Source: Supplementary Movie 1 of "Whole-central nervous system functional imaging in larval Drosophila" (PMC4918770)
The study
The authors build a fast multi-view light-sheet microscope and analysis software to record neural activity in the whole central nervous system (CNS: brain and ventral nerve cord) dissected from Drosophila larvae.

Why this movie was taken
It demonstrates the one-photon mode (488 nm, 5 volumes per second). The CNS of a third-instar larva, isolated from the body and embedded in agarose in saline, expresses the calcium sensor GCaMP6s in all neurons (57C10-GAL4, UAS-GCaMP6s). Grey is baseline GCaMP6s fluorescence, gamma-corrected to show anatomy. Colour is ΔF/F, the relative rise in fluorescence with calcium, from dark red (0.4) through yellow to white (3.8). All panels are maximum-intensity projections: dorsal view left, frontal view top right, lateral view bottom right. The printed clock counts from the onset of imaging, from 480.0 s to 1344.6 s; the movie shows selected sequences of a one-hour recording, so the clock may jump. Scale bar 50 µm. No CNS regions are labelled in the frames.

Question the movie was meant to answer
Where and when does neural activity occur across the isolated CNS, and does it show any spatial or temporal organisation?

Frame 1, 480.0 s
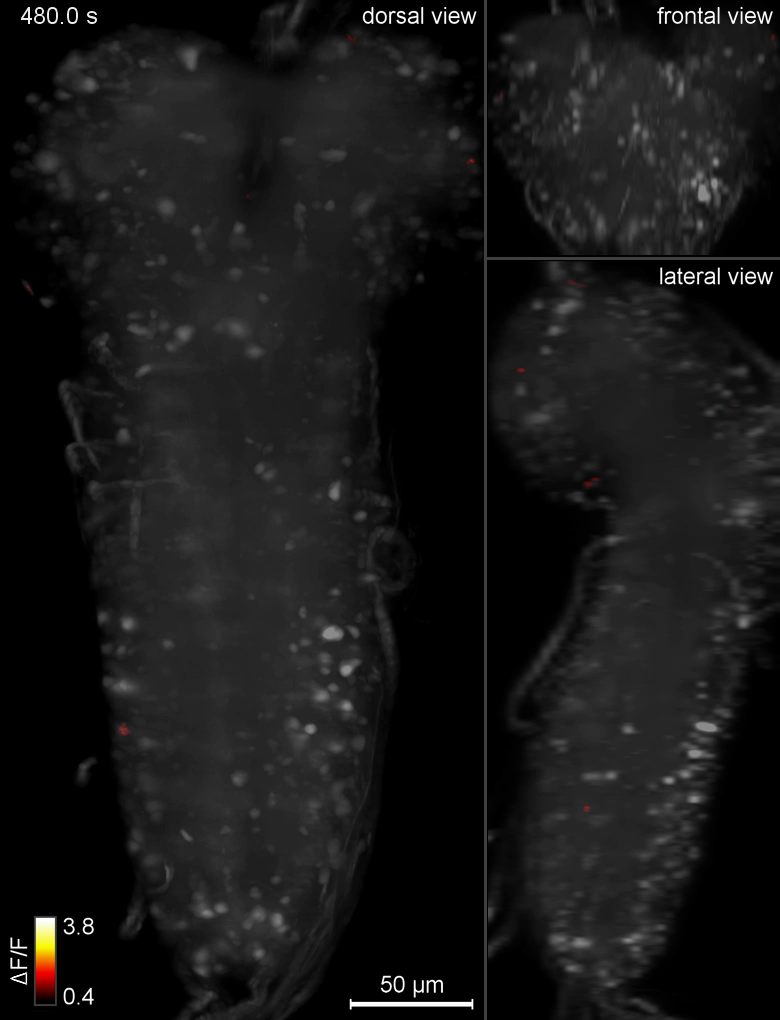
The system is a larva's whole central nervous system, cut free of the body: two brain lobes at the anterior end, then the subesophageal zone and the ventral nerve cord, which tapers toward its posterior tip where cut nerves trail away. Neuron cell bodies form an outer rind, seen as scattered bright somata, densest on the cord's ventral and lateral sides. They surround a smoother core, the neuropil, where axons and dendrites make synapses. Every neuron should carry GCaMP6s, so baseline brightness reflects expression and resting calcium, while ΔF/F reports calcium entering during activity, over roughly a second rather than spike by spike.

In the intact larva, segmentally repeated motor circuits in the cord fire in sequence to drive crawling, under the influence of the brain and sensory feedback. With muscles and sense organs removed, any organised pattern here must arise within the CNS itself; earlier work shows that isolated cords can generate such fictive motor rhythms.

At 480 s the CNS is in a quiet interval. Only a few weak, isolated spots exceed threshold, including one about the size of a soma at the lateral edge of the abdominal cord; those at the tissue margins may be noise. No neuropil segment is active, and no left–right pair or wave is visible.

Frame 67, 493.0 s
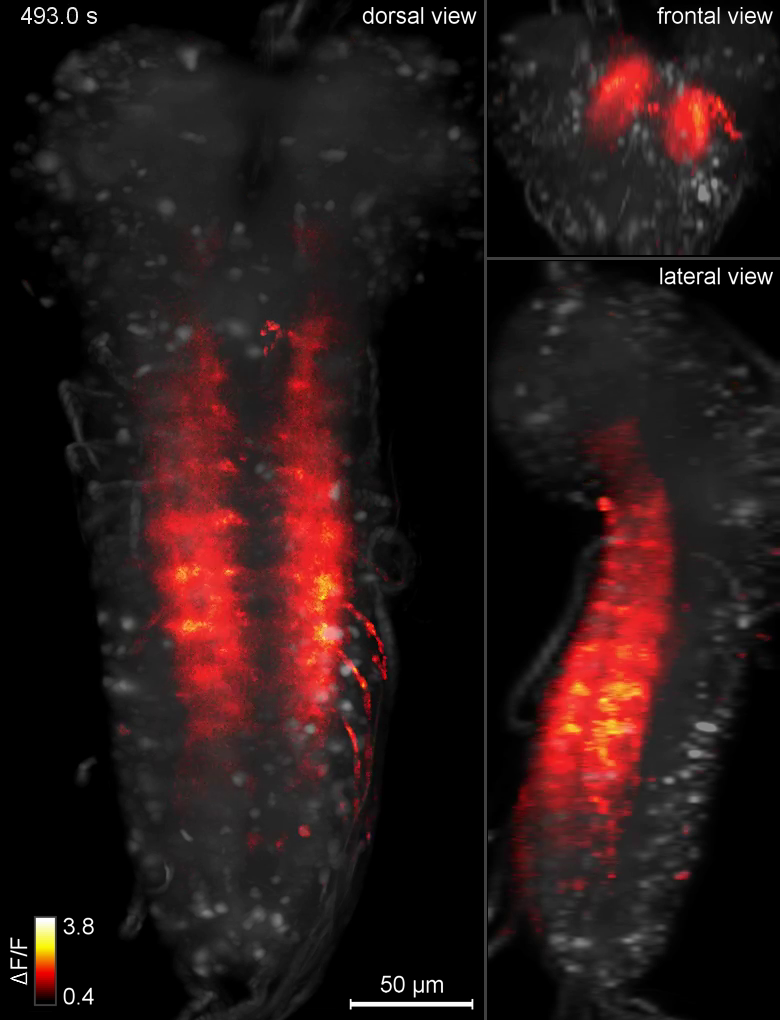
The ventral cord has left its quiet state and launched a bilateral burst, probably a fictive motor wave travelling anterior to posterior. The CNS stayed near silent until about 489 s. At 491 s calcium rose faintly in the anterior cord neuropil on both sides, along with a small midline cluster at the dorsal surface near the brain–cord junction. Two seconds later the strongest ΔF/F lies in mid-cord, with weaker signal ahead of it and the posterior tip still mostly quiet.

In intact larvae, this direction matches backward crawling. The wide lit zone partly reflects GCaMP6s's slow decay, so near-synchronous recruitment cannot yet be excluded. Activity fills paired columns in the dorsal neuropil, where motor neuron dendrites are known to lie, with segmental bright patches. Thin fibres leaving one side also light up, probably motor axons in segmental nerves, suggesting that output is reaching the nerves. The brain lobes stay below threshold, so widespread brain activity is not needed.

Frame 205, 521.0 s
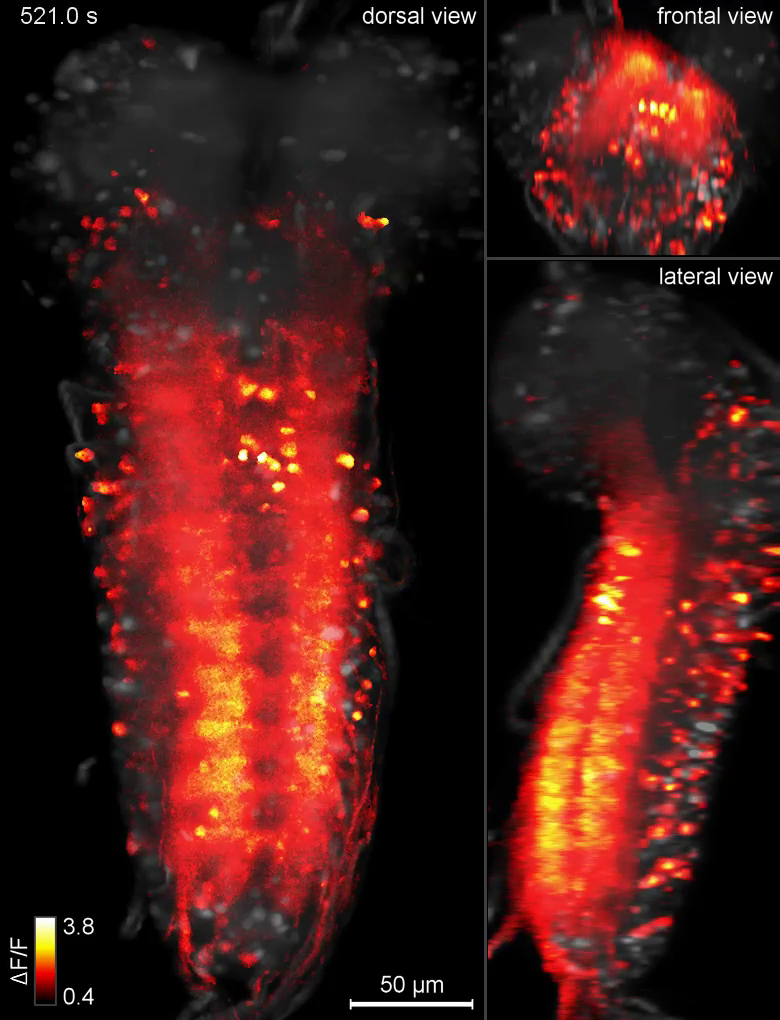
The ventral cord fires a train of backward-type waves. The first completes its run: its calcium peak, in mid-cord at 493 s, reaches the posterior segments by 494–495 s on both sides, as a front-to-back wave should. Two more follow, crossing mid-cord at about 506 s and 519 s, each covering roughly five segments (about 110 µm) in 1.5 s, so at 521 s the third has just reached the back. The cycle is about 13 s. Segmental nerve fibres along the flank and at the tip brighten with each wave, consistent with motor output.

Between waves the anterior columns work differently: they surge one side at a time, swapping every 3–6 s (496, 499, 504, 510 s and on), while the posterior columns stay matched left to right. In other isolated preparations such anterior asymmetry often accompanies backward waves and resembles fictive turning (PMC4637366). The cord is probably alternating a turning-like programme with backward waves.

Ventral and lateral somata, some near the brain–cord junction, a dorsal midline cluster and, from about 507 s, a soma at the posterior tip light up progressively and stay bright through the troughs. They probably accumulate calcium or fire tonically. Most of the brain stays below threshold.

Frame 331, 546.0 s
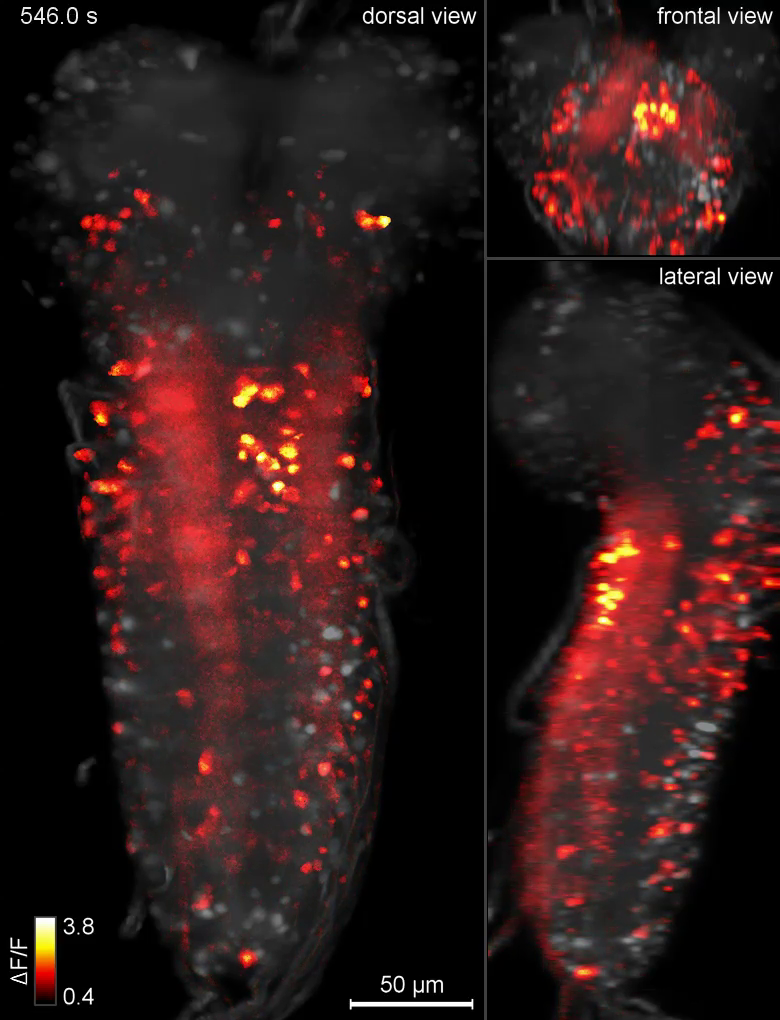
The cord fires a fourth backward-type wave and then quiets. The 521 s wave fades over several seconds, and the anterior columns go on surging on alternate sides (about 523 and 527 s) before settling at moderate calcium. At 537–538 s both mid-cord columns flare together, and by 539–540 s the peak has moved into the posterior segments: five segments in a little over a second, as in the earlier waves. Nerve fibres along the flank and then at the tip brighten with it, again suggesting motor output. The waves so far are about 13, 13 and 19 s apart, an irregular slow rhythm that needs no sensory feedback.

By 546 s most posterior neuropil is near threshold, but a column on one side of the anterior cord stays active. That outlasts GCaMP6s decay, so some input there is probably sustained. The dorsal midline somata, which lie in the anterior cord itself, stay strong, and the soma at the posterior tip stays bright through the trough. These cells evidently do not follow each cycle; they may set a slower excitability state.

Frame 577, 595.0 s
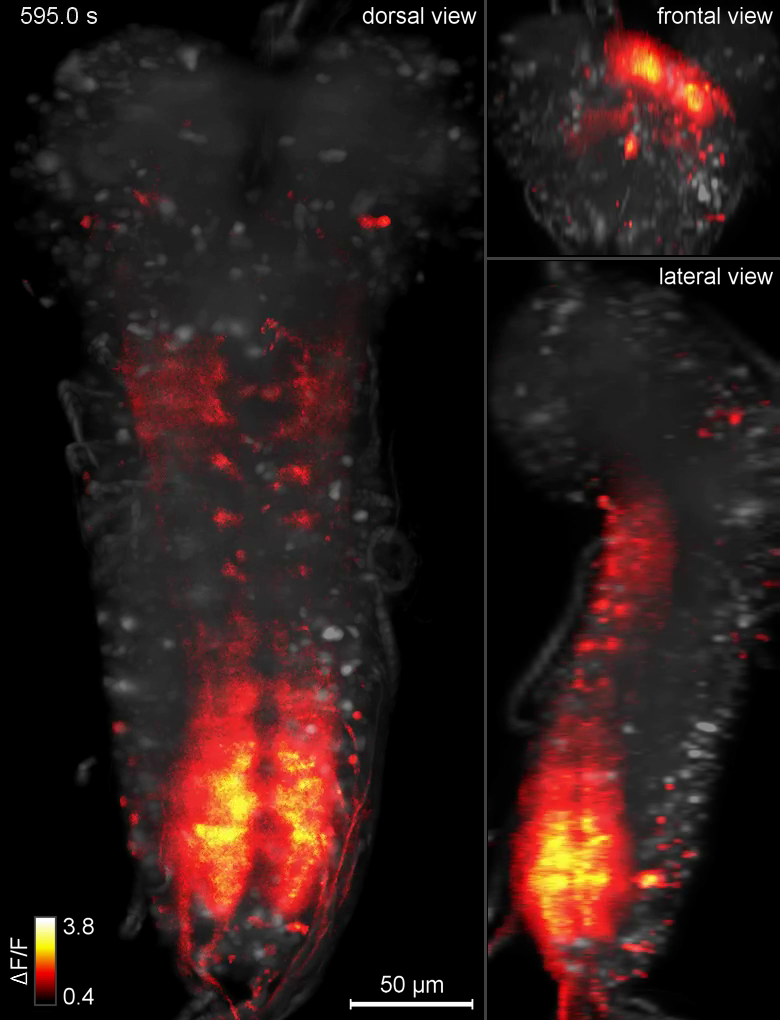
The posterior cord has fired a strong bilateral burst, probably starting a wave of the opposite type: posterior to anterior, as in forward crawling. The previous bout wound down through three partial events. At 549–550 s mid-cord fired weakly and almost at once across several segments. At 560–562 s the posterior columns burst together while the anterior columns glowed faintly, but mid-cord stayed quiet and no wave followed; isolated cords often fail this way after a synchronous posterior start (PMC4637366). At 568–570 s mid- and anterior cord fired a near-synchronous volley, and the cord was nearly silent by 584–587 s.

The new burst begins near 592 s, and by 595 s calcium peaks in both posterior columns, with nerve fibres at the tip bright, consistent with motor output there. Its leading edge is just starting to advance.

Anterior neuropil is active too, across a largely quiet mid-cord, so the two ends are probably coupled rather than joined by one sweep. Small paired, segmentally repeated spots beside the midline bridge the gap, perhaps interneuron arbors.

The dorsal midline somata faded over roughly 30–40 s, outlasting bursts as a slow state would. Yet this burst arose with them near baseline, so sustained elevation there, which I suggested set excitability, is not required.

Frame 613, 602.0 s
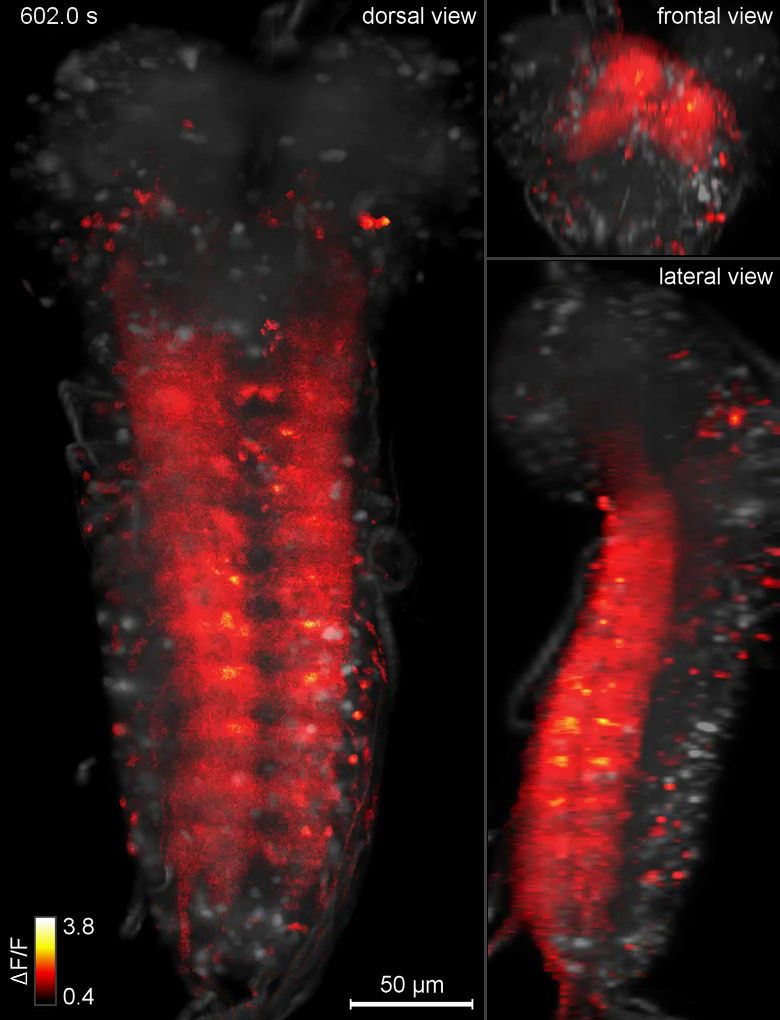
The posterior burst travels the length of the cord as a forward-type wave. Its leading edge moves about one segment per second in the posterior cord, then speeds up: mid-cord fills by 596 s, and the remaining anterior segments light within about half a second of one another by 597 s. The brightest patches shift from the posterior segments at 595 s to mid-cord at 597 s while the back dims. The fast anterior finish suggests that the wave runs into segments already primed, since the anterior columns and the paired medial spots were weakly active beforehand.

Activity then sinks everywhere by 601 s, and at 602 s the cord fires again nearly in synchrony, the posterior and mid-cord leading the front by less than a second. Calcium is strongest in segmentally repeated, paired patches in mid-cord, probably dense synaptic arbors common to each segment. Nerve fibres beside mid-cord light up on one side while those at the tip stay dim, so motor output has probably shifted forward.

This second volley reaches mid-cord only about 6 s after the first, faster than the 13–19 s backward rhythm. The dorsal midline somata rise again only after the posterior burst, suggesting they follow this bout rather than trigger it.

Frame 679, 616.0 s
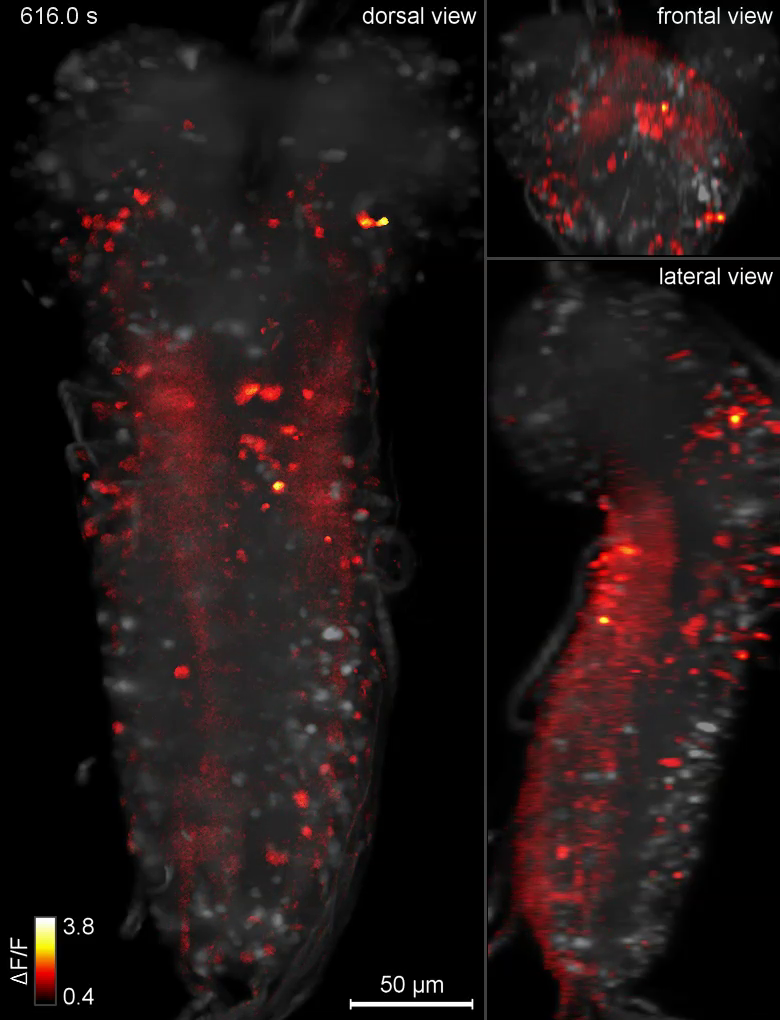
The bout is winding down, and the cord shuts off unevenly, from mid-cord and the posterior segments first and the anterior segments last. After the 602 s surge, the paired segmental patches in mid-cord fade within about 3 s while the anterior columns stay strong. That lag fits a weak forward-directed passage of activity on top of the near-synchronous surge, though longer-lasting input to the anterior cord would look the same. The posterior neuropil rebounds weakly around 609–611 s without launching another strong burst.

By 616 s medial mid-cord neuropil is near threshold. Anterior columns and a thin longitudinal strip, perhaps an axon tract, remain faintly active, longer than GCaMP6s decay alone would readily explain, so some drive probably persists.

Dorsal midline somata, and many ventrolateral somata of the anterior cord and brain–cord junction, hold or gain calcium as the neuropil falls. This strengthens the idea that they follow the bout, through slow calcium clearance, continued firing or both.

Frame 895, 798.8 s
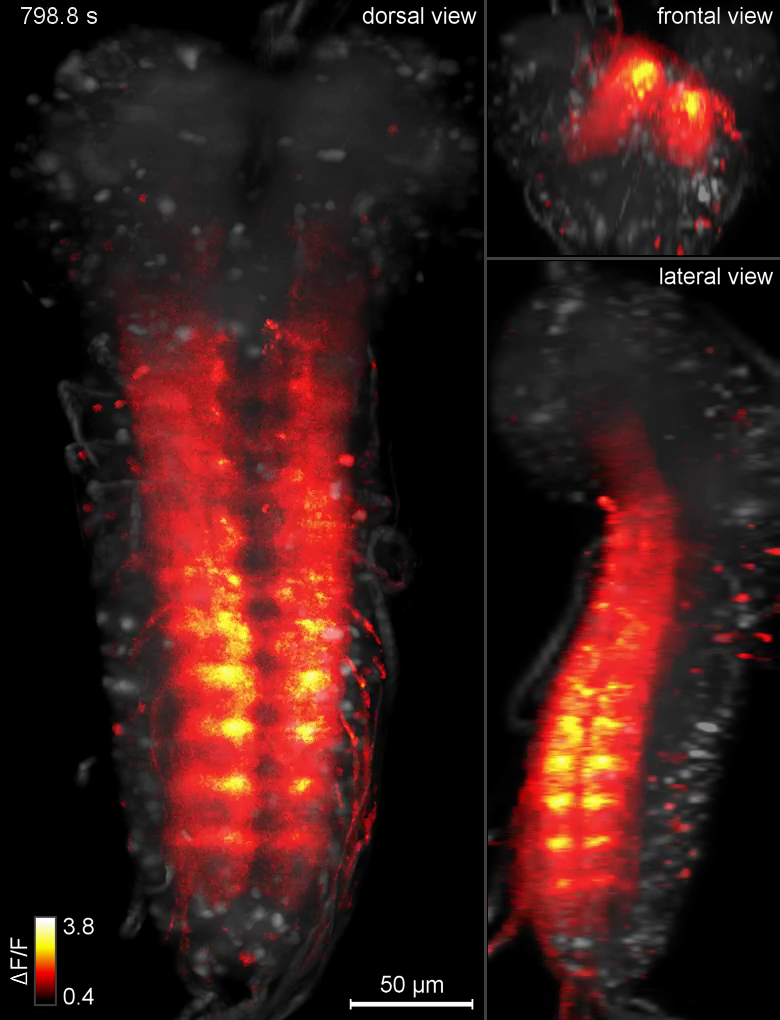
The cord has fallen silent and then, after a jump in the clock, launched a new bilateral bout in which both ends stir before the whole cord fires. The last bout ended fully: neuropil calcium dropped below threshold by 623 s, while dorsal midline and junction somata faded more slowly, mostly gone by 630 s. The clock jumps from 635 s to 775.8 s, where the cord is quiet, so what happened in between is unknown.

At 791 s calcium rises in both lateral columns of the anterior cord only. From 793.8 s small paired patches also glow in the posterior segments, with mid-cord still quiet. At 797.8 s the middle and posterior segments fire together, strongest toward the back, and by 798.8 s the brightest patches lie farther forward, in mid-cord. The volley is therefore near-synchronous with a slight posterior lead, closer to a fast forward-type wave than a backward one, despite the anterior start. Weak early activity at one end need not set the direction of the volley that follows.

Nerve fibres light up most clearly along one side and at the tip, consistent with motor output. The dorsal midline somata were largely quiet at onset and remain so, further evidence that they do not trigger bouts. The brain lobes stay almost silent.

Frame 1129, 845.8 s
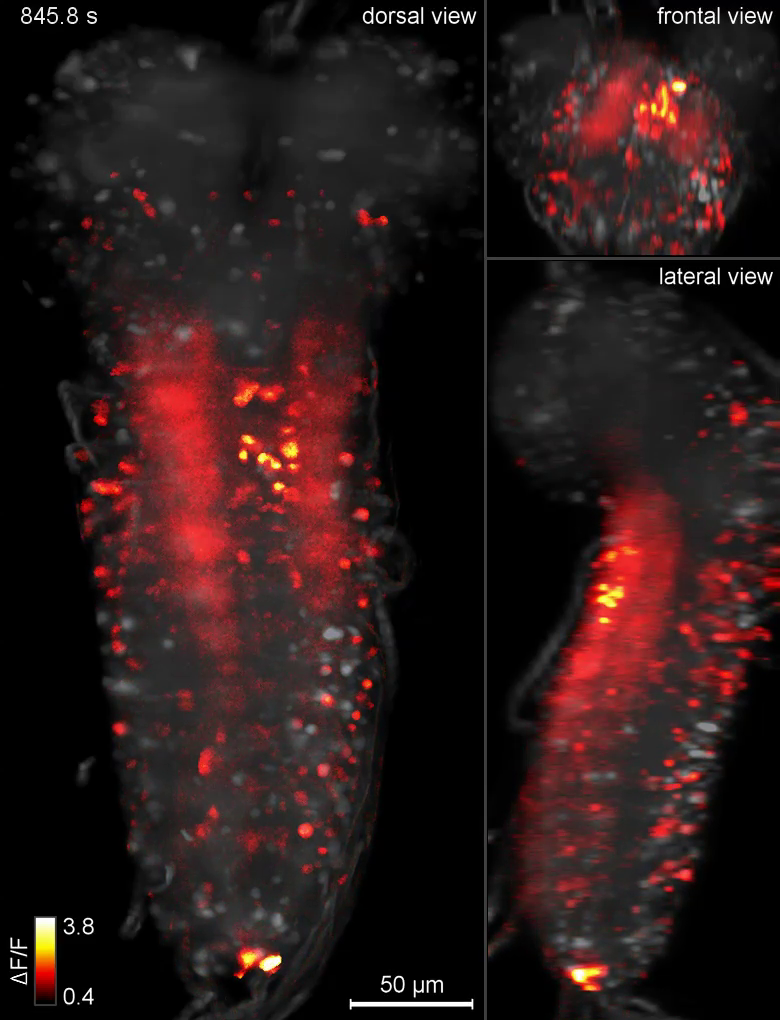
The cord turns the bout into a rhythmic train of five backward-type waves, then stops. After the opening volley fades, waves cross mid-cord at about 806, 813, 821, 828 and 836 s, a cycle of 7–8 s. Each starts behind the anterior columns and reaches the posterior segments about 1.5 s later on both sides, and fibres along the flank and at the tip pulse with it, consistent with rhythmic motor output. Between waves posterior calcium falls but does not clear.

The anterior columns again surge one side at a time. The same side flares in the second or so before each wave (804.8, 811.8, 819.8, 825.8 and 834.8 s), while the posterior columns stay matched left to right. An asymmetric anterior burst may therefore help trigger each backward wave; asymmetry and backward waves often coincide in isolated cords (PMC4637366).

After the last wave no new one follows. Posterior neuropil and nerves fall quiet by 845.8 s, while the anterior columns persist, more strongly on one side.

Dorsal midline somata rise after onset and stay high, as do many lateral somata. A few somata at the posterior tip start later, around 820 s, and become brightest as the neuropil collapses. They may be modulatory or neurosecretory cells, and could mark or help end the bout; timing alone cannot show which.

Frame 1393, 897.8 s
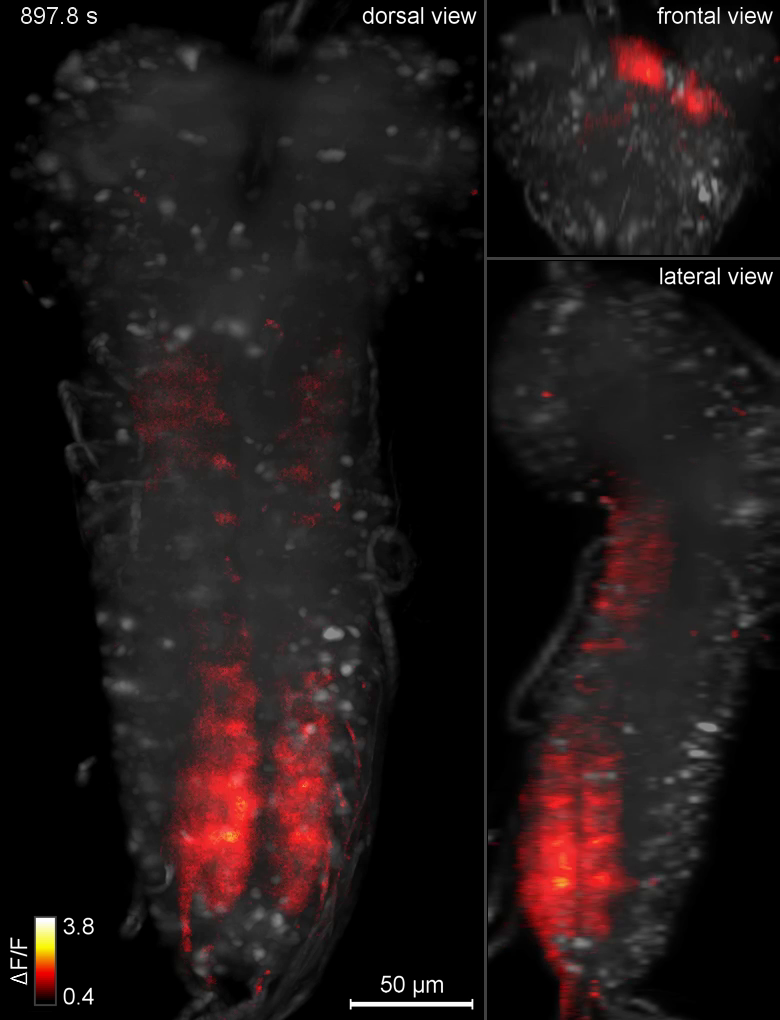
The cord rests completely, then starts a new bout from the back, repeating the motif seen at 595 s: a strong bilateral posterior burst, weaker anterior activity and a mostly quiet mid-cord. The anterior glow appears first, faintly, about a second before the posterior columns light at 896.8 s. Its recurrence suggests a preferred mode of the isolated network, probably a forward-type wave being launched, though no forward spread is visible yet. Small paired spots again reach through the gap beside the midline, perhaps the intersegmental neurons that couple the two ends. Nerve fibres along one flank and at the tip light up, consistent with motor output.

Before this, anterior neuropil sank, brightened once more on both sides around 854–856 s without starting a wave, and fell below threshold by about 867 s; the dorsal midline and tip somata declined by 872 s. Nearly everything then stayed silent until about 895 s. Those somata and the ventral rind remain near baseline as the burst begins, so raised calcium there does not appear to be needed to start it. The tip cells' slow decay could reflect lingering suppression after a bout, or merely slow calcium clearance.

